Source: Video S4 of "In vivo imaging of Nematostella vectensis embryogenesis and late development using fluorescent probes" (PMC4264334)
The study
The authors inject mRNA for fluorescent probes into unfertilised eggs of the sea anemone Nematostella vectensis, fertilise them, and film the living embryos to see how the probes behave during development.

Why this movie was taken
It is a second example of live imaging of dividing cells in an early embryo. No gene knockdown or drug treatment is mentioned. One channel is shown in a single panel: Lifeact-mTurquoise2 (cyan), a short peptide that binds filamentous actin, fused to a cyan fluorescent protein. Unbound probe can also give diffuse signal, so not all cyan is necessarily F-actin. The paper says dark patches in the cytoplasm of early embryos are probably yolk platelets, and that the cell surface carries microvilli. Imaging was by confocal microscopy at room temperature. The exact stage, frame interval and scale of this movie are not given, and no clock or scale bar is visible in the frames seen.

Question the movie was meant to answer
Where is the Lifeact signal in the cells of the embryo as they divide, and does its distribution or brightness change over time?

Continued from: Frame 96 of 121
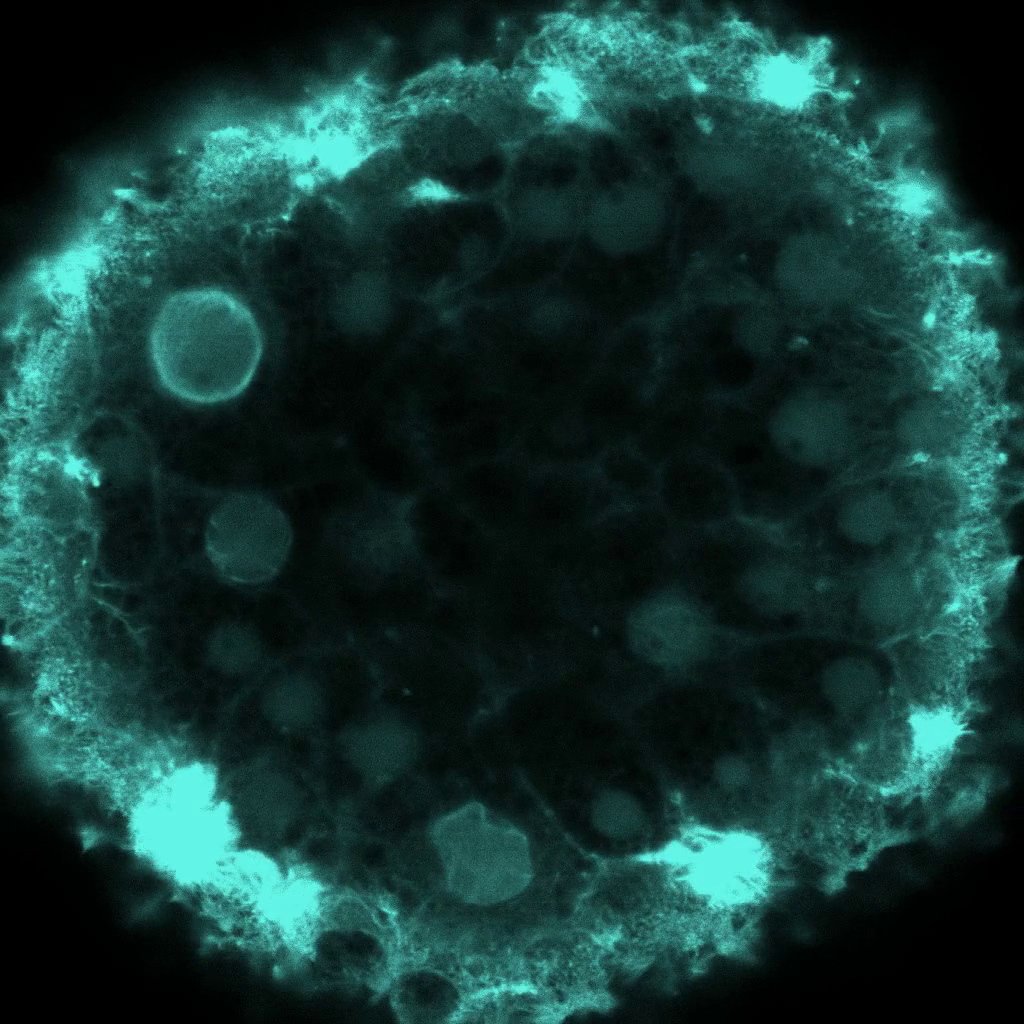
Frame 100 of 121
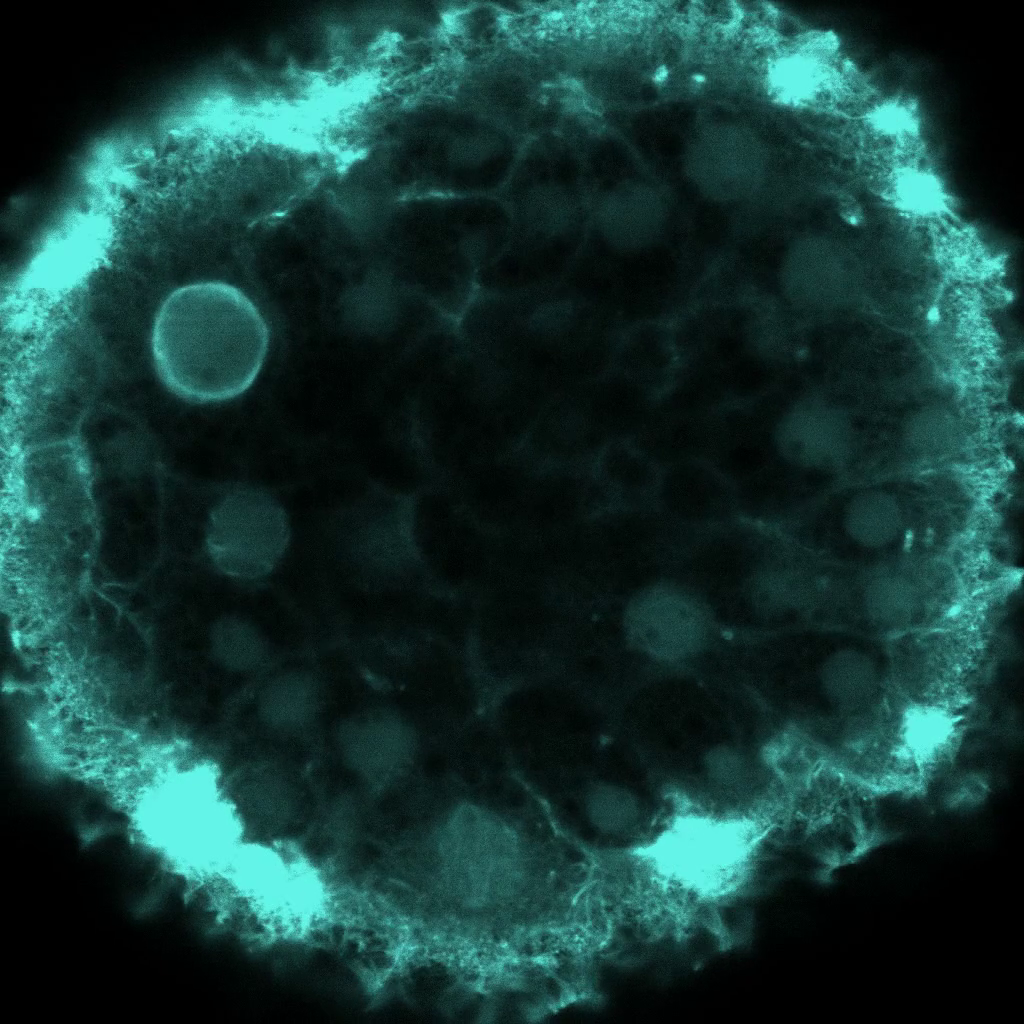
The scalloped nucleus has blurred, but its cell is not clearly entering mitosis. Its crisp outline faded over a few frames into a fuzzy-edged zone with faint streaks running toward the surface. It neither shrank nor crumpled, as nuclei that broke down earlier did, and its cell has not rounded. The streaks resemble those on the folded nucleus when the section only grazed it, so this is probably a wrinkled, intact envelope cut at a glancing angle, although early breakdown cannot be excluded.

The formerly folded nucleus keeps its even F-actin rim while its interior becomes smoother. The long-rimmed nucleus now carries short bright folds at its edge in place of a continuous rim, so its envelope is wrinkling or is also being cut nearer its edge.

At the recent division's interface, the actin clump thinned into a longer, straight strip, perhaps as furrow actin spreads along the daughters' contact. Two surface clumps nearby swelled steadily while another dispersed into fine strands. The two small rimmed profiles at the opposite surface disappeared, through cortical relaxation or a slight plane change.

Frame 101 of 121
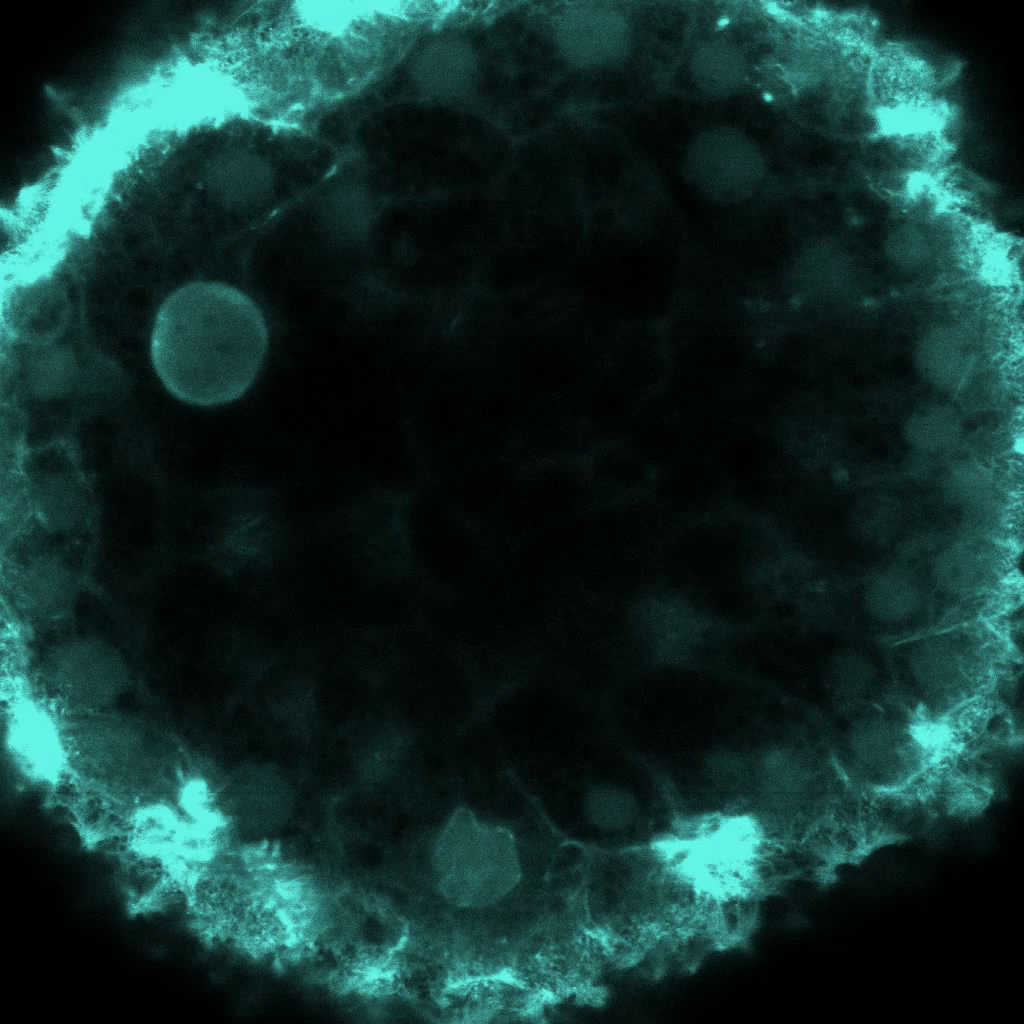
The scalloped nucleus is still intact. It has a crisp, bumpy outline with a pointed peak on the interior side and still holds diffuse probe, confirming that its recent blur was a grazing cut and not envelope breakdown. Its cell has therefore kept a wrinkled nucleus for some time without dividing, perhaps in a long preparation for mitosis or held there.

The embryo is again cut at a different, probably deeper level, since its outline is wider and many nuclei have changed together. Two interior nuclei have left only faint patches, and the one from the long-rimmed nucleus carries crossed bright streaks. Such streaks probably come from actin on wrinkled envelopes grazed by the section and not from spindles.

The formerly folded nucleus stays round and smooth, but its rim is thinner and weaker. With the plane changed, this need not be actin loss. Many plain nuclei now appear just beneath the surface, fitting an outer layer of interphase cells, while the dark interior probably reflects yolk scatter.

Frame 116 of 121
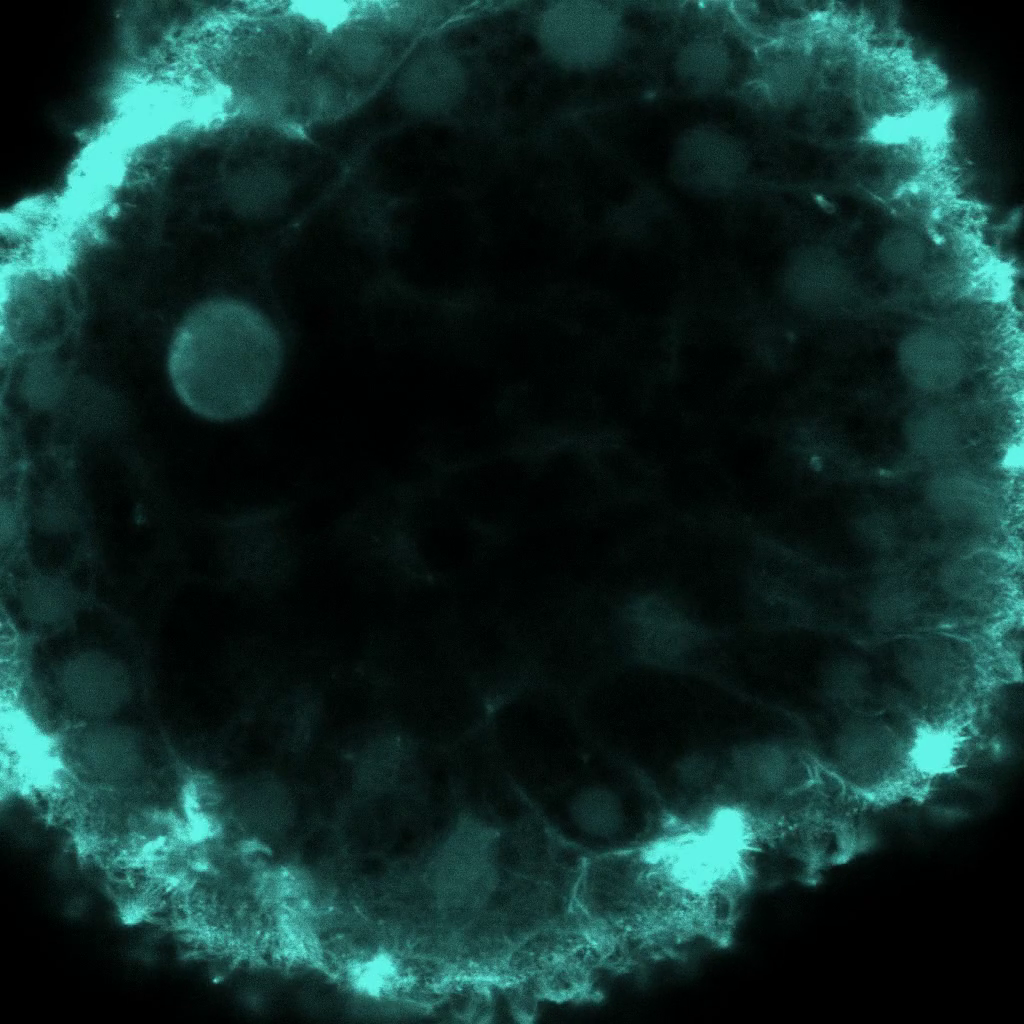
Most of the embryo is in a quiet phase: plain round nuclei persist beneath the surface and no cell visibly rounds or furrows. Surface actin is the more active pool, and neighbouring clumps go opposite ways. A small clump on one flank compacted into a bright, star-like tuft with radiating spikes, while a larger one loosened into strands. Microvilli are probably being gathered or released at individual cell borders, supporting local control. Just inside, a straight actin strip faded to a thin curved border while other short strips became forked, perhaps as membrane folds where several cells meet.

The scalloped nucleus kept its bumpy outline at first, then blurred into a ragged zone extending inward. A nearby round nucleus stayed distinct, so general blur is not enough to explain this. Envelope breakdown is possible, but a similar fade proved misleading before, and no rounded cortex has followed.

The formerly folded nucleus remains smooth and intact, with a patchier rim, so it still shows no sign of mitotic collapse.

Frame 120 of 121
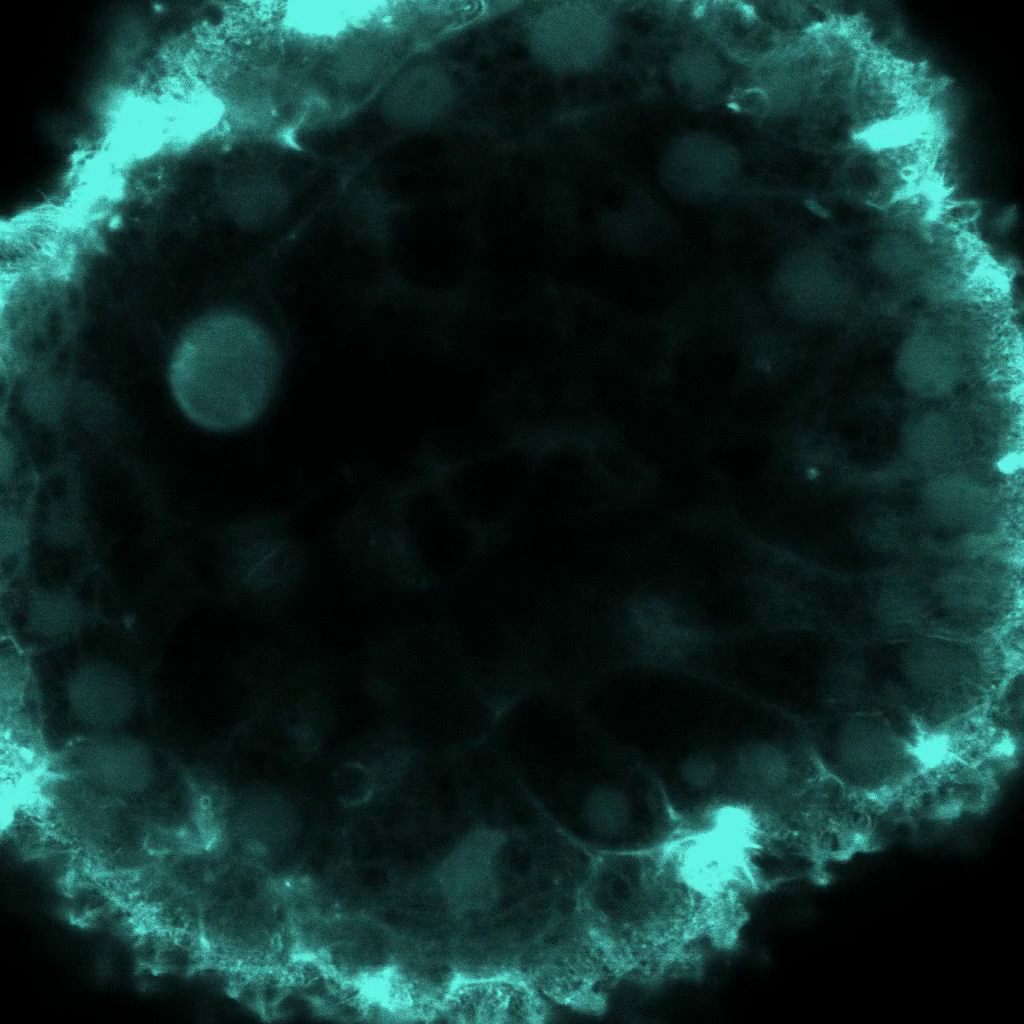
Surface actin keeps turning over while most of the embryo stays in interphase: plain round nuclei persist and no cell visibly rounds or furrows. The loosened clump nearest the ragged, formerly scalloped nucleus shrank steadily, leaving a thin stalk with a tiny Lifeact-rimmed ring at its inner end. A second, larger ring developed deeper inside from a faint curved fleck, and another small loop appeared beneath the opposite surface. These could be internalised vesicles coated in actin, or membrane folds cut across. Their hollow centres favour a membrane-bound structure over a solid bundle, though a continuing slight focal drift could bring them into view.

The compact, star-like tuft has already begun to loosen, so microvillar bunching is probably reversible, while the large clump nearby stays dense with a fine strip extending along its neighbour's border.

The ragged nucleus holds its angular, diffuse shape, still without a rounded cortex, so mitotic entry remains unproven. The formerly folded nucleus is still smooth and intact.

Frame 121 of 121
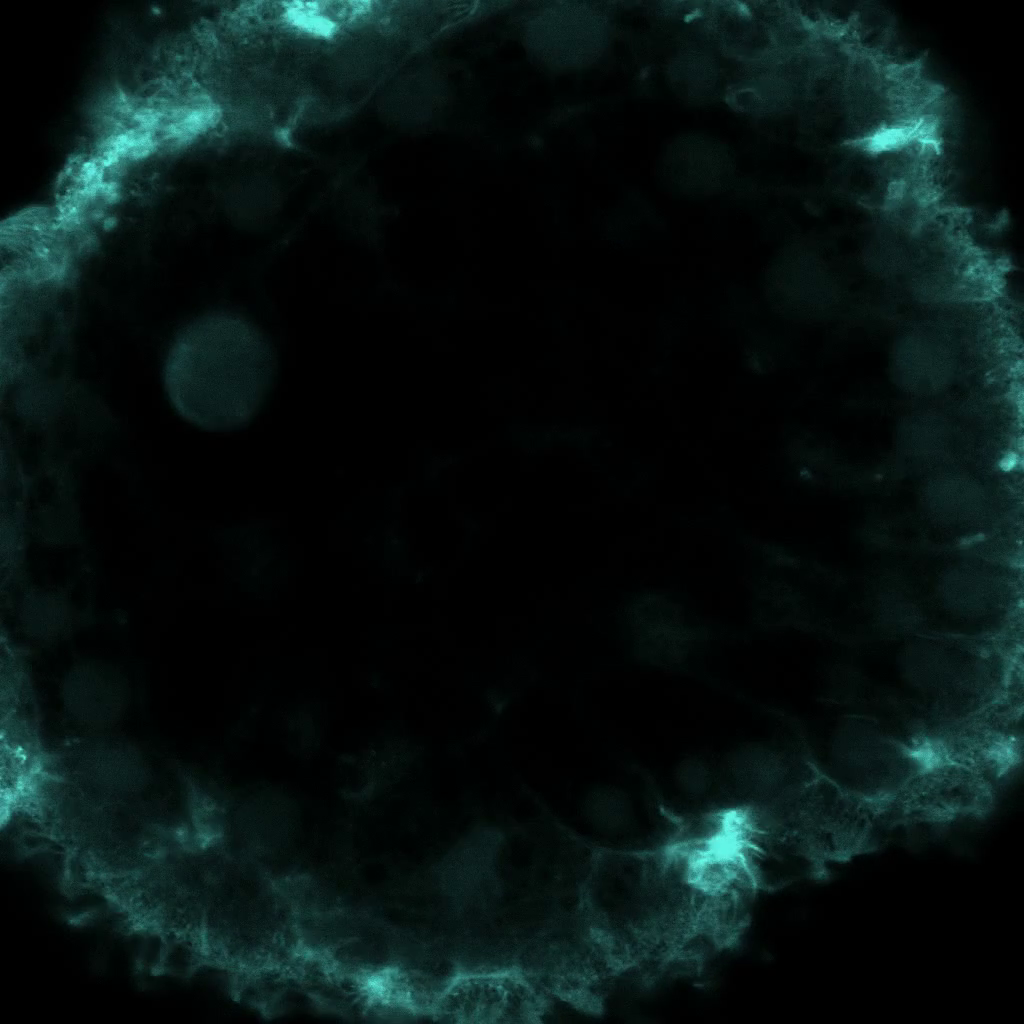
The embryo is still in its quiet phase, with no cell visibly rounding or furrowing. Lifeact signal fell everywhere at once, in surface coat, interior borders and nuclear diffuse probe alike. Such a uniform drop in one frame points to changed detection or illumination, not actin disassembly.

The dimmer signal reveals how the surface actin is built. Clumps that looked solid now resolve into bundles: the large one splays into bright spikes from a dense core, and another forms a tapered, forked sheaf. This supports bunched microvilli or folded, microvillus-rich membrane. It also qualifies my earlier notes, since some swelling and shrinking of clumps may have been saturated glare.

The formerly folded nucleus remains round and intact, with a faint partial rim, and the ragged one keeps its diffuse patch, so neither shows mitotic entry. The hollow rings have become hard to trace, leaving their identity unresolved.

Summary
This early *Nematostella* embryo divides its yolky cytoplasm among cells that keep their own cell-cycle timing while actin is redeployed within each. Times are frame numbers, because the interval is unknown.

In frame 1, Lifeact is strongest in the microvillar surface coat and its clumps, and one cell is already rounded; it divides at frames 9–11. A second, near the surface, divides around frames 14–19, and a third rounds up at the other flank (frames 17–20) without a visible furrow. Between frames 20 and 59, several cells run a shared sequence. The nucleus gains a Lifeact rim and crumples, then the cell rounds inside a continuous actin cortex and furrows, and its daughters' cortices fade. Furrows close in two or three frames in smaller cells, but the large flank cell seems to take from about frame 49 to 57. Frame 48 catches several rounded cells together, and frame 58 shows new daughters beside a cell in mid-furrow. Rising and falling cortical tension probably drives these shape changes, but tension was not measured.

From frame 59 the section is probably deeper. A surface cell divides around frames 83–86, and another probably divides at the opposite surface by frame 96. By frames 116–121 no visible cell rounds or furrows, although surface clumps still change.

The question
The movie answers this partly. Lifeact marks the microvillar surface, cell cortices, some nuclear rims and short strips at cell contacts, while diffuse nuclear signal is probably mostly free probe. The distribution does change with division: the cortex is continuous and bright in rounded cells (frames 5–10, 43–58) and fades in daughters (frames 30, 58–69, 96). Rims precede nuclear collapse in some cells (frames 22–27, 32–36, 63–69). No ring distinctly brighter than the cortex was seen at furrows, though one notch carried a small bright fold (frame 55). Jumps of the field or focus (frames 15, 49, 55, 59, 101), saturated clumps and a drop to about half brightness at frame 121 prevent a reliable reading of overall brightness.

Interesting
1. Actin rims and folds form on nuclei, but their fates differ. Some nuclei crumple within a few frames before rounding. The long-rimmed nucleus stays intact, with occasional creases, until the section leaves it at frame 101, and the large folded one, probably already streaked in frame 1, stays round to frame 121. In starfish oocytes the actin shell comes and goes within about two minutes and ruptures the envelope [PMC7028370], so rims that last most of the movie may be a different or stalled state. I am confident of the rims, not their function. Test: image Lifeact with a lamin or envelope marker and histone in z-stacks, then block the Arp2/3 complex.

2. Some furrows appear one-sided, from the interior (frames 49–57) or the outer side (frames 55–57), while others pinch from both sides. Spindle position may decide this. Confidence is moderate, since a tilted section can mimic it. Test: 3D imaging of myosin and microtubules, with spindle displacement.

3. Surface clumps grow and shrink independently; some form at furrows (frames 11–19, 58) and some persist without division. Bunched microvilli may store membrane for later furrows. Confidence is low, given saturation and drift. Test: unsaturated z-stacks with a membrane marker, comparing clump volume before and after nearby divisions.

